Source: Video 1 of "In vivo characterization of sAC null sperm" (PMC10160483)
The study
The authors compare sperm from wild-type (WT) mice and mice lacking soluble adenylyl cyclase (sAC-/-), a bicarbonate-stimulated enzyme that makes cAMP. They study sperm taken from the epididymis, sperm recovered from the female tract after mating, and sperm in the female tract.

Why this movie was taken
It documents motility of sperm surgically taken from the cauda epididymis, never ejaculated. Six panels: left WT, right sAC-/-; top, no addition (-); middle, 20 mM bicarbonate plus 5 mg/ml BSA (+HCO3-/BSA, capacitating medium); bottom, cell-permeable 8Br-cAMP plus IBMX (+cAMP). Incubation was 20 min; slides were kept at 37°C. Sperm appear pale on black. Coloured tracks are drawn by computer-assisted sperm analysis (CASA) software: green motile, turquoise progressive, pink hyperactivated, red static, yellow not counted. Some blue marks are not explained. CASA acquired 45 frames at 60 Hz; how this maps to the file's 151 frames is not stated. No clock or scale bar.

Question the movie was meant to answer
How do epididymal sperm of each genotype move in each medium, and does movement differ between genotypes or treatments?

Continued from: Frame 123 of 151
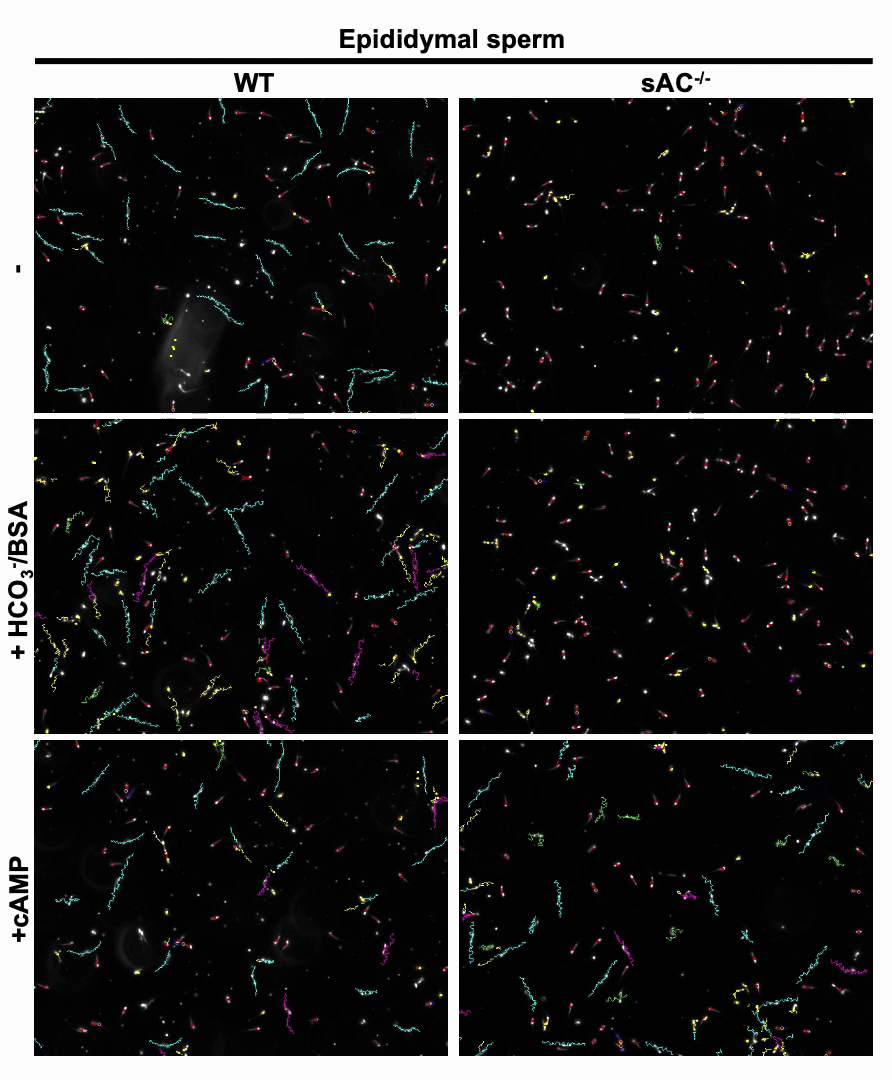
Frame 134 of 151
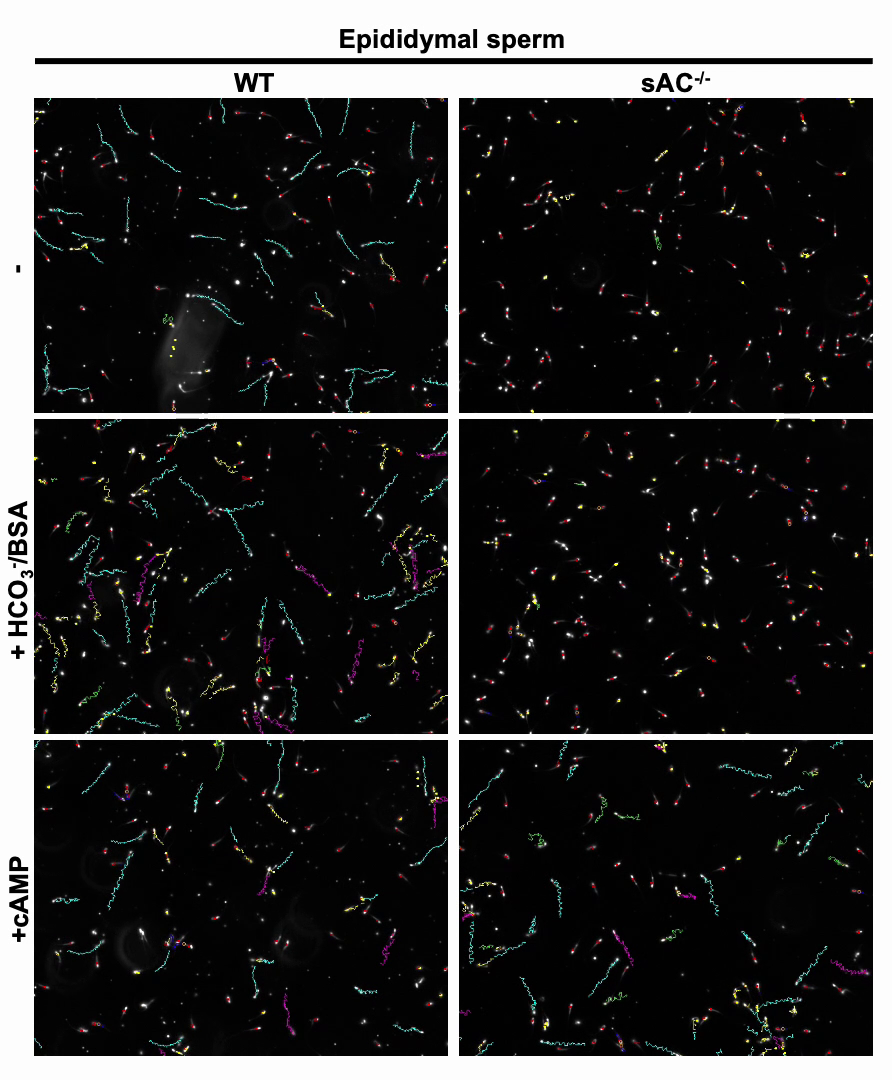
Motile WT sperm finish the same looped swimming bout. Without additions and in bicarbonate/BSA, heads that were partway along at frame 123 advance gradually to near their track ends, while static neighbours stay put. This again shows continuous flagellar thrust and no new response.

If the panels share one recording time and magnification, track shape shows what capacitating medium changes. Progressive WT swimmers in bicarbonate/BSA end up about as far from their starts as those without additions, but their heads swing about one and a half times as widely. The stronger beat therefore goes largely into side-to-side swinging and adds less to net travel. Known from other work, such vigorous bending helps sperm detach from the oviduct lining and penetrate the egg's coat, which this movie does not test.

Several sAC-/- sperm in cAMP also finish long tracks, some zigzagged. Nearly all those in the other two media stay in place. Bicarbonate/BSA evokes no effective travel without sAC, and the minority that twitch or pivot are not clearly more numerous with it, although a subtle effect on weak flagellar movement cannot be excluded.

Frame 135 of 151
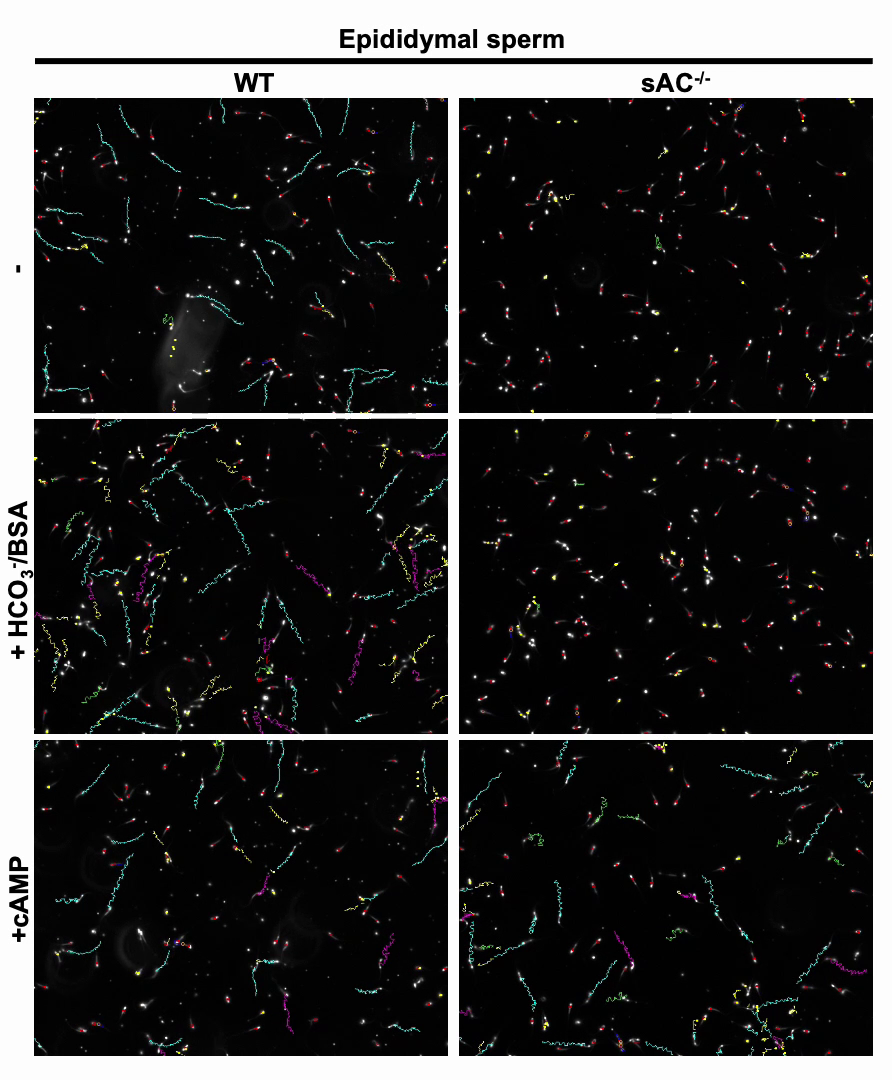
The sperm have not changed behaviour; the same brief swimming bout has started again. In one step, many WT sperm in bicarbonate/BSA go from the far ends of their zigzag paths back to the starts, with some flagella now extending off the track behind the head, while static neighbours stay put. This sixth reset again follows 23 frames, so it adds no independent cells.

The starting positions show that swimmers have no shared heading: two neighbouring WT cells start close together, yet their paths diverge. Each flagellum probably sets its own cell's course, with no sign of flow or a common attractant steering the population.

Nearly all sAC-/- heads without additions or in bicarbonate/BSA show no comparable return as their clips restart, consistent with little net thrust without sAC-derived cAMP.

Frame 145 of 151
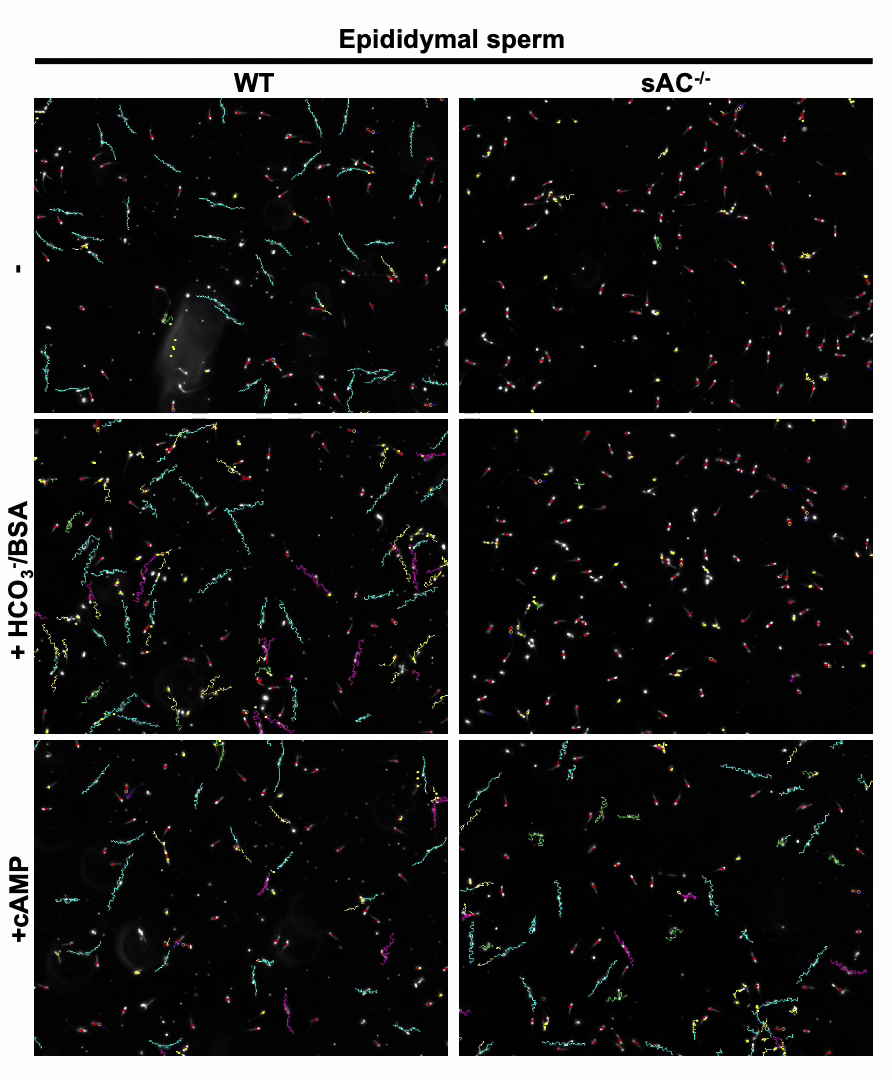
Motile WT sperm are again partway through the looped bout. Heads in bicarbonate/BSA that were at their track starts at frame 135, and heads without additions, whose clip restarted one frame later, advance gradually while static neighbours stay put, as continuous flagellar beating requires. Several sAC-/- sperm in cAMP also move inward along long tracks, whereas nearly all those in the other two media hold their positions. This matches earlier mid-pass frames and shows no new response.

Together, the panels fit a pathway in which bicarbonate acts through sAC to make cAMP, which then drives effective beating. Supplied cAMP bypasses the missing step, but only in some cells.

These sperm never met seminal fluid or the female tract. Known from other work, bicarbonate is held at or below about 5 mM in the cauda epididymis but is about 25 mM once sperm mix with semen (PMC9929232). Without sAC, sperm probably could not use that cue to start swimming, but other signals there might still act, which this movie cannot test.

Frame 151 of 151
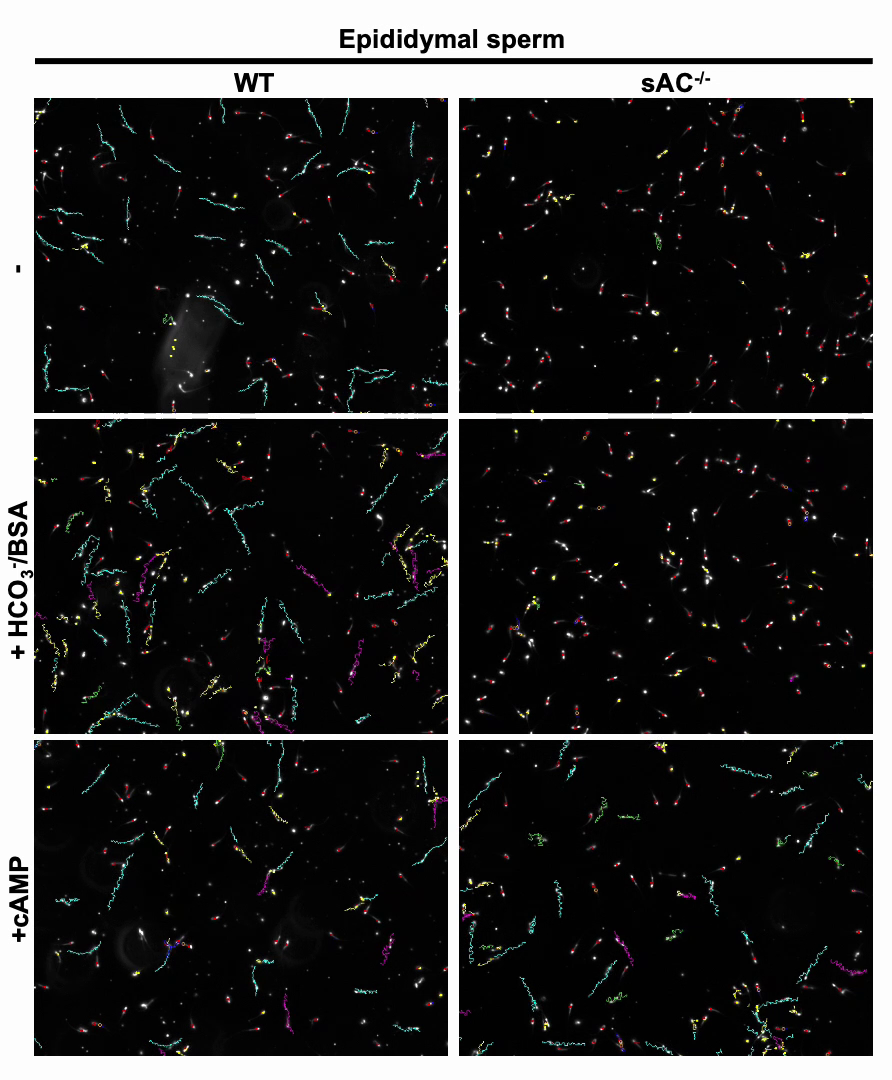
Motile WT sperm keep pushing forward through the same looped bout. Without additions and in bicarbonate/BSA, heads that were partway along at frame 145 move a little further toward their track ends, with no jump. If the loop shows about every second CASA frame, this interval covers only about 0.2 s. In other work, mouse sperm beat at 2-3 Hz at rest and about 7 Hz with bicarbonate (PMC2991337), roughly half a beat to one and a half beats in that time, so a small advance is expected.

Several sAC-/- sperm in cAMP also advance, while nearly all those in the other two media hold their positions. Unexplained marks appear beside a few sAC-/- cells in bicarbonate/BSA, but those heads do not travel, so this is not rescue.

The movie ends mid-pass with no population having changed mode. It supports sAC being needed for epididymal sperm to swim effectively, with or without bicarbonate/BSA, and supplied cAMP partly replacing it. One field per condition cannot show how completely, or whether rescued sperm could fertilise.

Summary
Sperm swim when dynein bends the flagellum, and cAMP, probably through PKA, makes that beat effective. Bicarbonate normally raises cAMP by stimulating sAC (known from other work). The 20 min incubation came before the movie, so the motility states are already set at frame 1 and no population visibly changes mode by frame 151.

WT sperm without additions swim progressively on fairly smooth paths. In bicarbonate/BSA they travel about as far, but their heads swing about one and a half times as widely and more cells are scored hyperactivated. Nearly all sAC-/- sperm stay in place in both media; a minority twitch or pivot on the spot, and one without additions travels about half a typical WT distance. With cAMP, many sAC-/- sperm swim progressively and a few are scored hyperactivated, while others remain static; WT sperm are similarly mixed.

Swimmers advance gradually between resets at frames 20, 43, 66, 89, 112 and 135 (136 for WT without additions). The 23-frame spacing suggests one CASA recording of about 0.75 s, looped with frames skipped. The repeats are therefore the same cells, not replicates. Two sAC-/- clips start late: the cAMP clip is a still image until about frame 19, and the clip without additions until about frame 42. Fixed cells in them before then are not evidence of immobility. The drawn tracks persist throughout and do not show swimming starting.

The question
The movie answers clearly that movement differs, but only partly by how much. WT sperm travel in all three media, and bicarbonate/BSA changes their path shape. sAC-/- sperm barely travel without additions or in bicarbonate/BSA, but many swim with cAMP. Frame 1 shows the contrast in tracks. Frames 20 to 31 to 42 show WT and rescued heads advancing while most sAC-/- heads in bicarbonate/BSA hold position; from frame 43 the same is shown for sAC-/- sperm without additions.

This supports missing cAMP as the main cause. In other work, 8Br-cAMP rescued sAC-null sperm even without IBMX (PMC11855772). One field per condition cannot establish the size of the differences or complete rescue, and the paired additions here (bicarbonate with BSA, 8Br-cAMP with IBMX) cannot be separated from this movie.

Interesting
1. Rescued sAC-/- sperm zigzag without added bicarbonate or BSA, swinging the head about as widely as progressive WT sperm in bicarbonate/BSA. cAMP may be enough to drive vigorous bending, perhaps partly by promoting calcium entry. Confidence is fairly high that the zigzags are real and low for the mechanism. Test: high-speed flagellar imaging with PKA or CatSper inhibitors, and 8Br-cAMP and IBMX given separately.

2. With cAMP, short, tangled paths scored only as motile are commoner in sAC-/- than in WT sperm, yet progressive sAC-/- cells travel about one and a half times as far as WT ones. Global cAMP may not replace locally timed sAC signalling, or some cells may be partly stuck. Confidence is low that this is a genotype effect, from one field each. Test: blinded scoring across animals, a dose series, and light-activated cyclase targeted to the flagellum.

3. Many WT sperm stay static even with cAMP, and progressive tracks look no commoner than without additions. Some cells may be dead or damaged, or cAMP may not limit their motility. Confidence is moderate for the static cells and low for the cause. Test: viability dye and ATP measurements alongside single-cell tracking before and after cAMP.

